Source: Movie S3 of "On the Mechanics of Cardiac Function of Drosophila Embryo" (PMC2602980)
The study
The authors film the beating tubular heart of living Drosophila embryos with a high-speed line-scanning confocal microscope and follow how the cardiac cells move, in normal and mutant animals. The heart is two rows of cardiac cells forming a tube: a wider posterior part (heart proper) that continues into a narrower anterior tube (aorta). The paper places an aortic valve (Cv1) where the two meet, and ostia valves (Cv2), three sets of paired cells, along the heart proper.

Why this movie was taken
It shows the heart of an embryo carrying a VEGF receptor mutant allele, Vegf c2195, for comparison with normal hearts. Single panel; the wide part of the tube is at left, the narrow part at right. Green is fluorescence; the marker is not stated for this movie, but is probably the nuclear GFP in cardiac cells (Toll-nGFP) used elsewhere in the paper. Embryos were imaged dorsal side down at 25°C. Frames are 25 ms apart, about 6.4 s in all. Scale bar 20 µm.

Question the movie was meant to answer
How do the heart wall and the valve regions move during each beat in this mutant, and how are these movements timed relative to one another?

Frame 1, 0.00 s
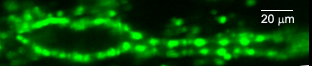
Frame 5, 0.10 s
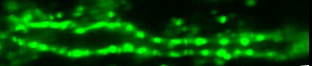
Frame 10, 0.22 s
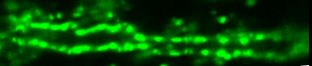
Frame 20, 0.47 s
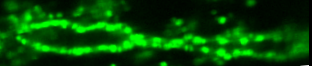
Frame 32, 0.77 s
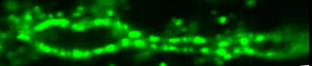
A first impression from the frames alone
The far aorta alternates: open at onset then closed afterwards, closed at onset then open afterwards. The rows of the far aorta stand apart when beats 1, 3 and 5 start and nearly meet afterwards. They are crowded together when beats 2 and 4 start and stand apart afterwards. Each beat therefore flips the state, whatever the interval (about 1.5, 1.05, 1.3, 1.3 s). After beat 5 the closure is brief and reopens without a new beat, so the pattern may be breaking down. Possible causes are 2:1 conduction into the aorta, long refractoriness or calcium alternans in aortic cells, or a slack tube that collapses only when it began the beat filled. Alternation is inferred from only five beats and could be chance.

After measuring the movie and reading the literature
Fly aorta narrows on some heartbeats, not others
In films of one mutant and one normal fly embryo, the front vessel narrowed far from the heart after 6 of 10 heartbeats and stayed open after 4; in the mutant these took turns over five beats, in the normal embryo they did not.

What cannot be tested comes first. There is no calcium, voltage, flow or depth record, so the cause of the closures is inferred, and each test of cause that I could run was inconclusive or negative.

The reader's description holds for this movie. In the far aorta, after beats 1 to 5, 18, 5, 19, 0 and 20 image columns close clearly, and midline brightness before the five onsets alternates: 124, 205, 135, 168, 140. That is closure on 3 of 3 odd beats and slight or no closure on 2 of 2 even beats. No frames are duplicated. Beat 3 is the weakest case, because tissue beside the far aorta moves and blurs then.

The near aorta behaves differently. It narrows on four of five beats; on beat 4 the narrowing passes the near aorta and stops before the far part, and on beat 2 it hardly starts. So beats differ in how far forward the constriction reaches. On closing beats the far part closes 11-17 frames after the near part. Within the far part, however, only beat 1 runs outward; beat 3 has no order and beat 5 runs the other way. A single smooth wave is therefore not shown there.

The normal embryo, Movie S1, is the useful comparison. The first stretch of aorta closes on 5 of 5 beats, but far closure occurs on beats 2, 3 and, weakly, 5; beats 1 and 4 stay open. There, closing times do increase with distance. In all, 6 of 10 beats in two embryos close the far aorta. The effect is not confined to the mutant, and beats 2 and 3 closing in succession break strict alternation, which in S3 has a chance of 0.06-0.10.

As to cause, all four beats after a failure succeeded and one of four after a success did, but p=0.09. Failures tend to follow longer, not shorter, intervals (p=0.125), against simple 2:1 block; weaker heart strokes tend to accompany them (p=0.08), which leaves load or passive collapse open. None is significant.

The paper does not report or plot it: I read the text and opened Figures 1-4 and S1; the mutant kymographs stop at the gate. The nearest paper opened is the source itself. Searches found no fly-embryo report, but older insect work was out of reach. What remains new is a modest description: the far aorta closes on some beats only, in two embryos.

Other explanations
1. Passive collapse or load effect (0.2). For: far columns close almost together on S3 beats 3 and 5; weaker heart strokes tend to accompany failures (one-sided rank permutation p=0.08). Against: near-to-far delays; far aorta stays open after S3 beats 2 and 4 though the heart had emptied partly.
2. Tilt, neighbouring cells or body movement (0.12 as whole cause; larger for S3 beat 3). For: local shift f104-165, far sharpness falls. Against: S3 beats 1 and 5 without such a shift; same effect in S1.
3. 2:1 conduction, refractoriness or calcium alternans as proposed (0.12). For: all 4 beats after a failure succeeded, 1 of 4 after a success did. Against: permutation p=0.09; S1 beats 2 and 3 both succeed; the longest known interval in each film preceded a failure (S3 60 frames, S1 37) and the shortest a success (42; 29), the reverse of short-interval refractoriness, though that trend too is not significant (p=0.125). S3 beat 4 stops midway.
4. Independent slow rhythm of the far aorta, about 2.5 s (0.08). For: S3 closures at f34, 128, 233. Against: outward timing in S1.
5. Effect of the mutant (0.03). Against: seen in the one normal embryo too; frequency cannot be compared with one embryo each.
6. Chance produced the strict pattern: adequate (0.06-0.10) and favoured by S1.

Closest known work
Nearest opened: PMC2602980 (source, read in full). Same: these movies, heart and Cv1 timing. Differs: nothing on the aorta beyond Cv1 beat by beat. What is left as new is the description that far aortic closure occurs on some beats only (6 of 10, two embryos).
PMC11925464 (opened, word search): fly valve between aorta and ventricle cycles with the beat; the passage returned shows no aortic failures.
PMC13156796 (opened, word search): Pvr/Pvf2 needed for valve cells at the aorta border; bears on the mutant, not on skipped closure.
PMC4728315 (opened, word search): fly myotonic dystrophy model, heart block discussed in patients; no alternate-beat aortic block in the passages.
PMC12965717, PMC5459509 (opened, word search): adult fly rhythm and its control; no such event in the passages. PMC5825839 (opened, no match).
PMC8539281, PMC10209431 (not opened; openings): vertebrate alternans, a general likeness only.
Nine searches found no fly-embryo report. Older insect physiology was not reachable, so absence in print is not shown.

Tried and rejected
Duplicate or spliced frames: none. Global drift: none, local motion in beat 3 only. A single smooth wave through the far aorta: not supported on S3 beats 3 and 5, so my earlier speed estimate is withdrawn. Short-interval refractory block: trend runs the other way, p=0.125. Heart stroke as cause: p=0.08, with overlap (S1 0.36 fails once and reaches once; S3 beat 2 at 0.29 fails while beat 5 at 0.27 reaches). Previous-beat rule: p=0.09. Nucleus tracking at x~245 is ambiguous in beat 3 and not used. Valley depth at x=160, 190, 228 in S3 disagreed or showed nothing (few nuclei, neighbours). In S1, x=220-236 drops below the colour threshold (false zeros late in beat 1); I use x=155-212 and 258-300. S1 is contrast-enhanced by the authors, so only row positions are used. Heart columns of the width map in a check not used. S2, S4 not measurable in the aorta.

